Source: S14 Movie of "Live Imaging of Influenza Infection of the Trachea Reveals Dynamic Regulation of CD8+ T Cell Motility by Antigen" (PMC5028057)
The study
The authors set up live imaging of the trachea in influenza-infected mice and measure how CD8+ T cells move in the infected airway on different days after infection.

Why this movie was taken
It is one of four closer, higher-resolution (512p) views, two from day 8 and two from day 9, taken to look at the behaviour of individual cells; this one is day 8. C57BL/6 mice received GFP-expressing OT-I T cells, which recognise an ovalbumin peptide, and were then infected through the nose with X31-OVA-I, an influenza virus carrying that peptide. The mouse was anaesthetised, ventilated and warmed, and the exposed trachea was imaged between cartilage rings by multiphoton microscopy. Green is GFP in the transferred T cells. The second harmonic (collagen) signal has been removed, so the surrounding tissue is not visible. Single panel; the printed clock runs from 0 to 23 min 41 s, with about 26 distinct images (roughly one per minute, inferred). Scale bar 10 µm. Whether each image is a projection through depth is not stated for this movie.

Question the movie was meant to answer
What do individual CD8+ T cells look like and how do they behave in the infected trachea at day 8?

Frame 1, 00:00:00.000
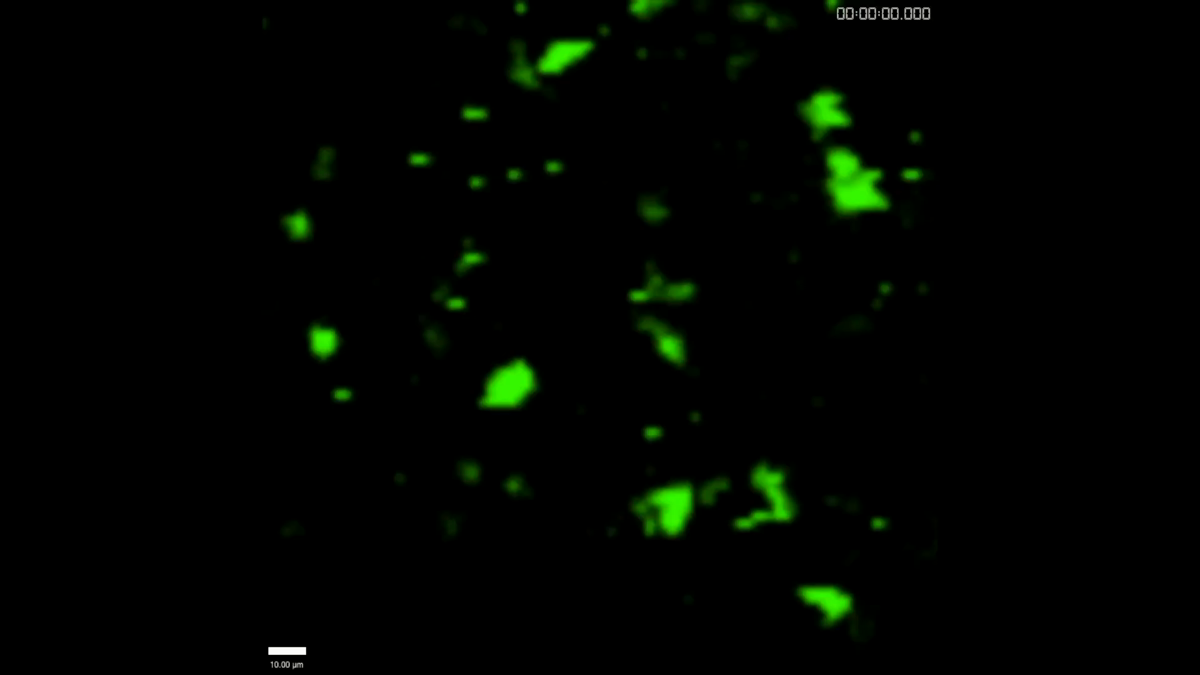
The OT-I cells here are effector CD8+ T cells in the influenza-infected tracheal wall. Their shared receptor recognises an ovalbumin peptide presented on MHC class I, and because the virus carries that peptide, infected airway cells can display it. From other work, such cells are primed in draining lymph nodes, expand over several days, and enter the airway through inflamed vessels. There they crawl by pushing out actin-rich fronts and contracting the rear, pausing where antigen or adhesion holds them, and they kill infected cells by contact. By day 8 virus is usually falling steeply, so cells may be searching more than engaging targets. The movie probes this through shape and movement. Only transferred T cells carry GFP, so epithelium, collagen, vessels and the host's own T cells are present but unseen.

At the start, the T cells are scattered through the tissue, with one tight group of two or more. Many are polarised or irregular rather than round: bodies about 10–15 µm across carry corners, lobes or thin extensions, as expected of activated, crawling cells, while a few are compact. Dimmer ones probably lie partly out of the imaged depth. The smallest specks, a few µm long, are too small for whole cells and may be cell fragments, protrusion tips or background. Motility cannot be judged from one frame.

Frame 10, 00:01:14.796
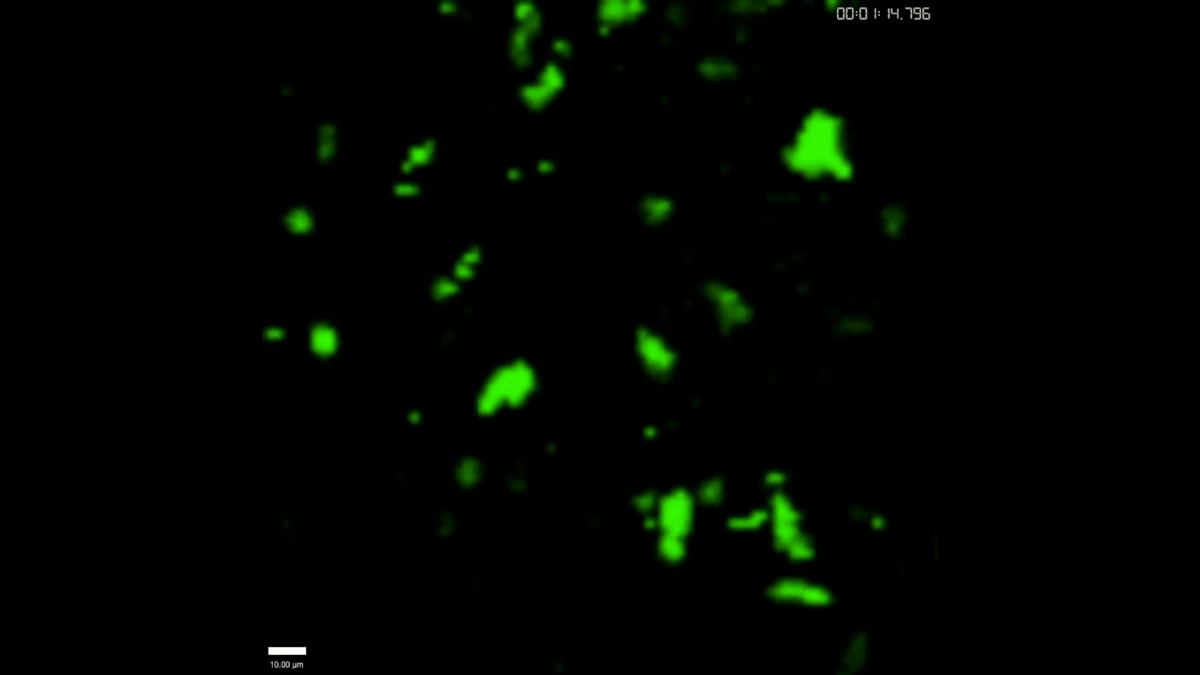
The T cells are now showing mixed behaviour: some hold their place while others crawl and change shape. A compact, nearly round cell about 8 µm across has not moved, so whole-tissue drift cannot explain its neighbours' displacement. The large cell near the centre also stays put, but a notch has opened in its margin, so its actin cortex is probably still remodelling while it is anchored or probing locally.

Elsewhere, the lowest bright cell has stretched to about 17 µm and its centre has shifted roughly 7–8 µm in 75 s, about 6 µm/min, consistent with amoeboid crawling. Another nearby has drawn out to about 20 µm.

The tight group and the cell beside it have been replaced by one broad mass about 18 µm across. Cells may have converged, or some may have left the imaged depth; at this interval their identities are uncertain. Whether the stationary cells are held by antigen, adhesion or simply a pause cannot be told, because targets are unlabelled.

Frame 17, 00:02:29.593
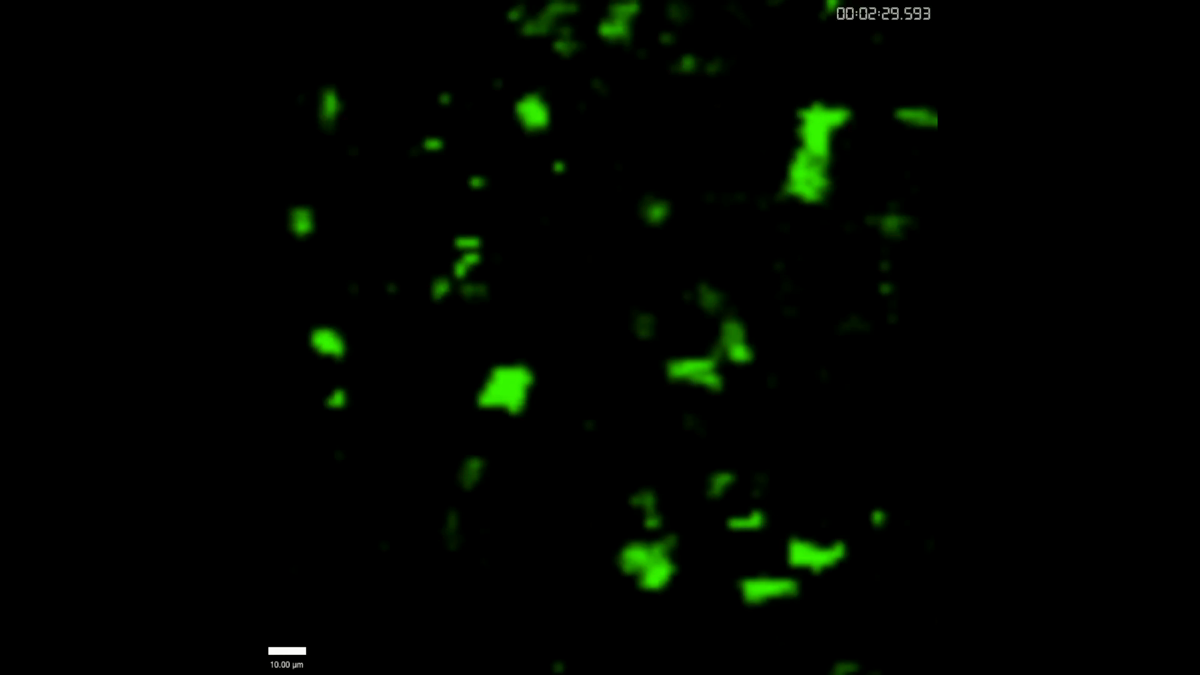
The crawling T cells keep moving while the anchored ones stay in place, so the two behaviours now persist over a second interval. The lowest bright cell has advanced about 9 µm (near 7 µm/min). The neighbour that was drawn out to 20 µm has shortened to about 16 µm and turned roughly a right angle, suggesting that it retracted its old rear and built a front on another side. A two-lobed cell beside them has shifted about 13 µm (near 10 µm/min), the fastest likely run of this interval.

The broad mass has lengthened to about 28 µm with a waist, which favours two or more touching cells over one. Two mid-field cells, if matched correctly, have moved closer, and a faint process now spans the gap between them. This could be a brief contact or an overlap in depth.

The large central cell is still in place but its notch has filled and new corners have appeared, supporting cortical remodelling during anchorage. The compact cell has elongated slightly with only about 1 µm of displacement. What holds these cells remains unknown.

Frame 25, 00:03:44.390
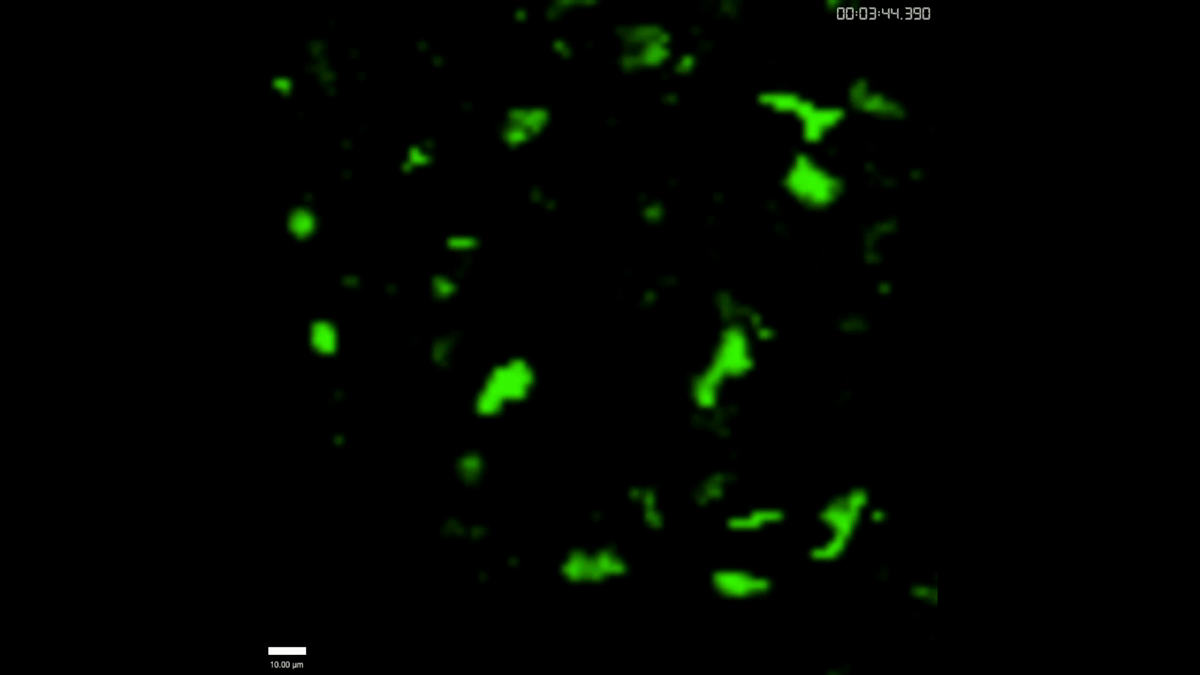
The T cells are separating, stretching and crawling while their anchored neighbours stay put. The broad mass has split into a branched, elongated cell and a compact one with a clear gap between them, confirming it was at least two cells and that their contact was brief.

The lowest bright cell, advancing another 7 µm or so, now has a broad front and a narrow trailing tail, as expected if actin pushes the front while myosin contracts a uropod. Its neighbour has stretched again to about 22 µm and shifted roughly 10 µm, so it lengthens and shortens as it moves. A two-lobed cell or pair nearby has shifted about 15 µm, near 12 µm/min if matched correctly.

The mid-field pair now forms one dumbbell about 25 µm long: two cells in contact or overlapping in depth, or one stretched cell after the other left. The large central cell has narrowed obliquely in place, and the compact cell has rounded up again without moving.

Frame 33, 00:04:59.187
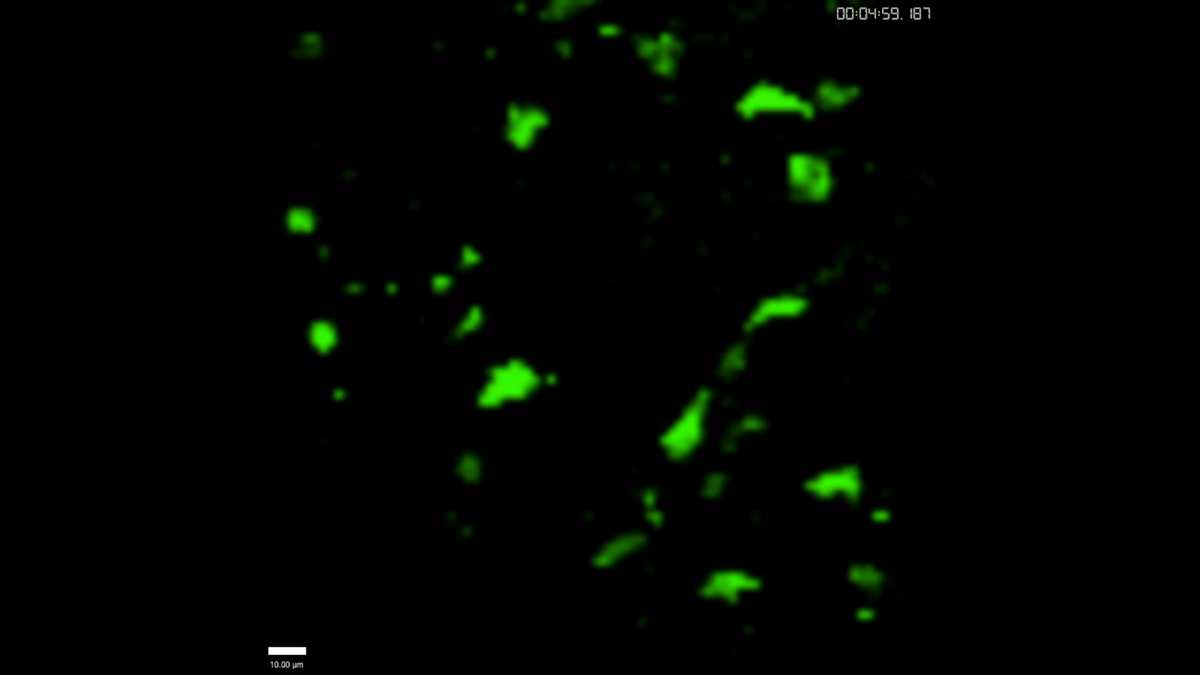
The T cells that had made contact are now crawling apart, while the anchored cells still hold their places. The mid-field dumbbell has given way to two bright elongated cells, most simply its two partners leaving in opposite directions at roughly 9–13 µm/min. That favours two cells over one stretched cell, although the upper one could have come from another depth. A small dim body remains between them, which may be a trailing process or a third cell lying partly out of depth. The lower is strongly polarised, with a broad end facing away from the contact site and a tail toward it, as expected of an actin-driven front and a contracting uropod.

The formerly branched cell has drawn into one broad front with a trailing tail and advanced about 9 µm (near 7 µm/min), probably because one competing protrusion won. A dimmer cell lies just behind it. The lowest bright cell has slowed to about 2 µm/min while its front spread and lobed, so crawling is intermittent. Its neighbour has retracted its long lower arm and shifted about 11 µm.

The large central cell and the compact cells at its side of the field remain in place, the central one still changing its margin.

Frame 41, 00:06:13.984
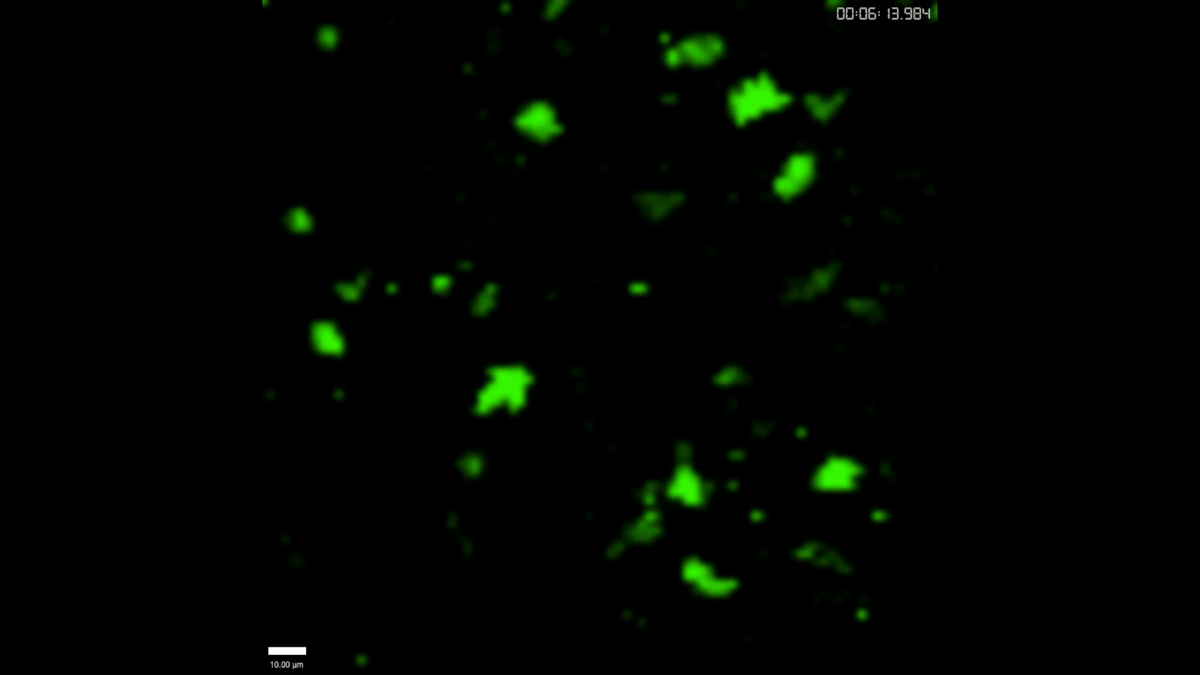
The T cells are still mixing fast crawling with pauses and reshaping. The lower cell leaving the mid-field contact has advanced about 16 µm, near 13 µm/min, with its broad end leading and a dim, narrow tail behind. This supports the front-rear polarity inferred earlier, with actin extending the front and myosin probably drawing in the uropod. Its former partner is no longer recognisable as a bright cell; only faint signals lie near its path, so it probably moved out of the imaged depth.

The formerly branched cell has slowed to about 4 µm/min: its tail has shortened and its body has broadened into several corners, as if the rear caught up while the front stalled or probed. The neighbour of the lowest bright cell has also pulled in its arms with little displacement. The lowest cell has resumed crawling, shifting about 6 µm (near 5 µm/min) while it bent into two lobes, perhaps turning.

The large central cell has reopened a deep notch between two arms without leaving its site, so anchorage there does not stop cortical activity. The compact cells hold position.

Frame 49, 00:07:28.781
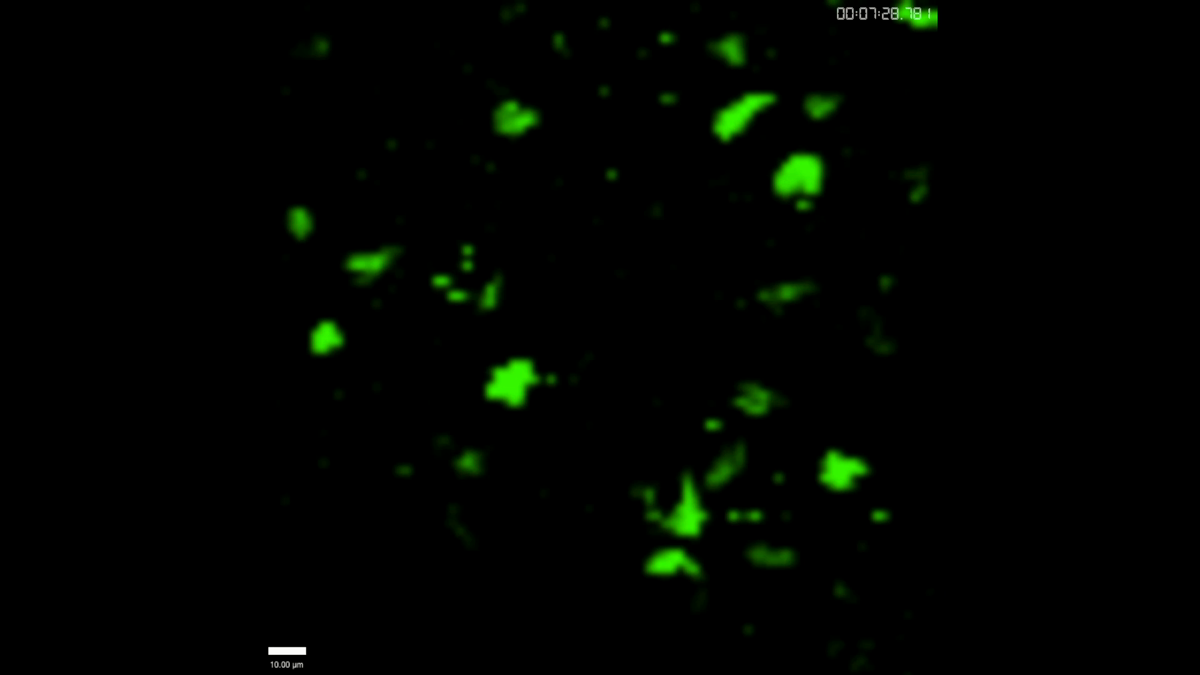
The T cells are repolarising as well as crawling. The lowest bright cell, which had bent into two lobes, has moved about 10 µm (near 8 µm/min) with a broad end leading and a thin arm behind. This supports the earlier guess that it was turning: one lobe probably became the actin-driven front and the other the contracting rear.

The lower cell from the mid-field contact keeps its heading but has slowed to about 5 µm/min, its broad front now drawn into a sharply tapered tail. The two cells have converged to within a few µm, with no visible contact. A dim cell behind them has faded and another has appeared nearby, probably through movement in depth.

The formerly branched cell has stretched again to about 18 µm and shifted roughly 6 µm, while the compact cell beside it has spread and notched in place. The large central cell has replaced its deep notch with several short lobes, its centre shifting only about 2–3 µm, so it probably keeps probing locally.

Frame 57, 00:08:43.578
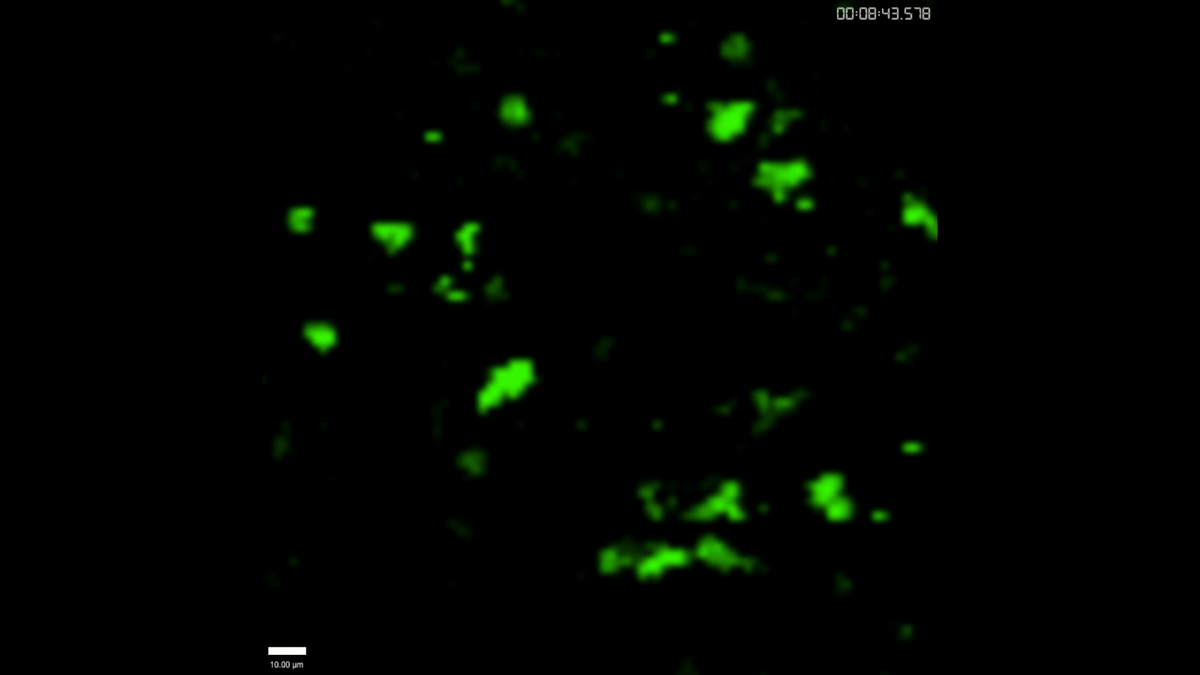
The T cells are regrouping: crawlers have converged while others broaden or extend new protrusions. Three cells now lie almost end to end in a row about 43 µm long, touching or overlapping in depth. The rightmost is most simply the dim cell that lay beside them, advanced about 12 µm (near 10 µm/min) with a broad front and a tail trailing behind. The tapered cell may have joined the row at its previous speed or become the branched cell just above; this interval cannot decide. Crowding could reflect a shared path or local cue, but neither is visible.

The lowest cell's former neighbour has moved about 7 µm and formed two lobes with a waist, perhaps squeezing through a gap or overlapping another cell. The formerly branched cell has shortened and broadened, while its compact partner has shifted about 4 µm and put out protrusions. The large central cell has stretched to about 20 µm with little displacement, so it still seems anchored. Several specks stay exactly in place, making immobile fragments or background likelier than protrusion tips.

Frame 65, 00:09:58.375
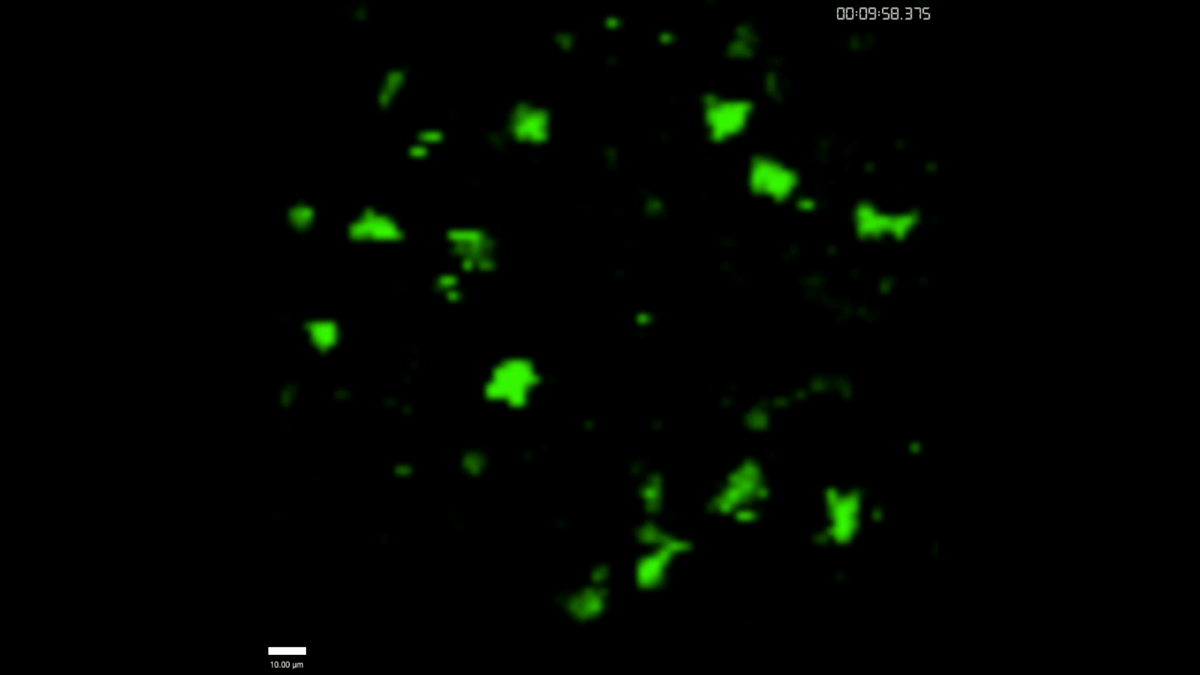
The T cells that had gathered end to end are dispersing, so this encounter lasted no more than about two and a half minutes. A bright cell now lies at the row's former centre, with a rounded body and a thin, forked arm behind it. A dimmer cell sits about 22 µm farther on, centre to centre. If that is the row's leading member, it crawled near 11 µm/min, but the third cell cannot be placed, so partners may have swapped. Such a short contact favours crossing paths over stable adhesion.

The branched cell above has broadened and moved about 7 µm, while the two-lobed cell has become a forked body, probably by sending out competing protrusions. A dim cell nearby has rounded, with a faint beaded strand about 25 µm long beside it, possibly a stretched tail or parts of another cell out of depth.

The large central cell has contracted to about 16 µm in place. Two upper cells have spread and shifted about 5–6 µm, whereas other compact cells stay fixed.

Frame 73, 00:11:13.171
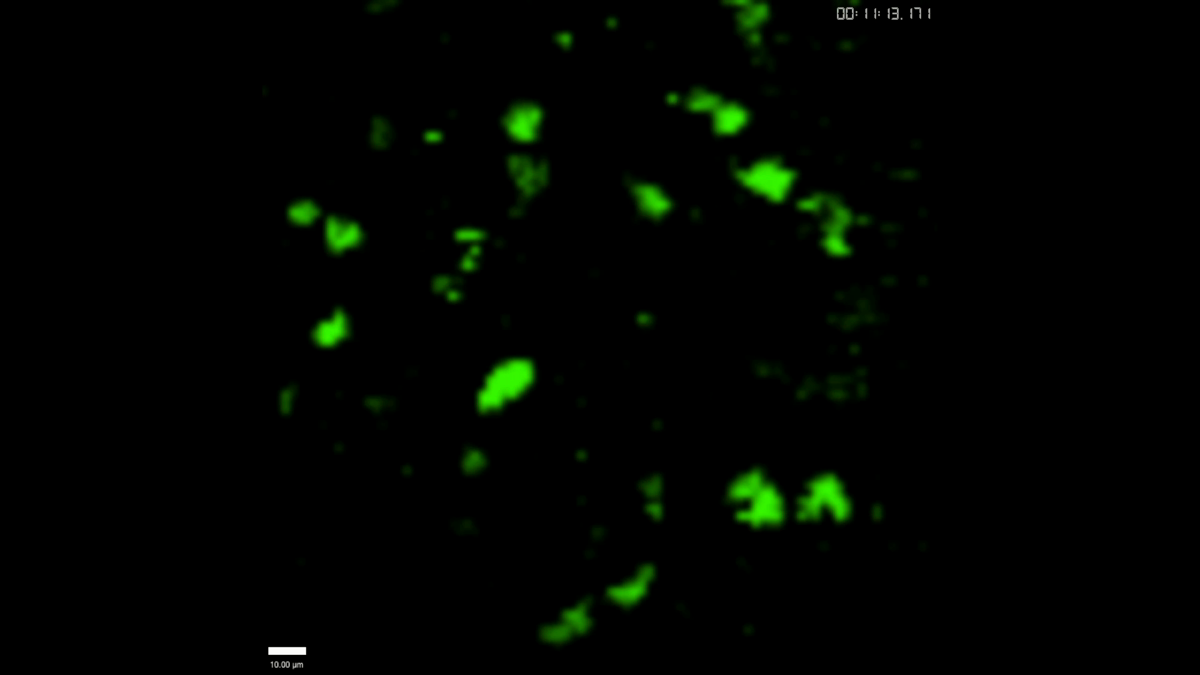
The T cells that met end to end are now crawling away one behind the other. The bright rear cell has advanced about 11 µm (near 9 µm/min) and the dimmer leader about 8 µm (near 6 µm/min), so they stay about 20 µm apart. Parallel headings make a shared path or guidance cue somewhat likelier than a chance crossing, though neither is visible. In other influenza work, chemokine-rich trails left by neutrophils appear to guide CD8+ T cells in the infected trachea (PMC5063845). The rear cell's forked arm has become a single tail, as if its uropod had been drawn together.

The branched cell and the forked one have closed their gap from about 16 to 3 µm. The forked cell moved toward its former arms and now leads with a broad end, two arms trailing behind. Its arms probably merged into one front while the rear split, perhaps around an unseen obstacle.

Elsewhere, an elongated cell has curved and shifted about 13 µm, and a bright cell has appeared where only a faint speck lay, probably entering the imaged depth. The beaded strand has faded into specks, so its identity stays unresolved. The large central cell has lengthened again without leaving its site.

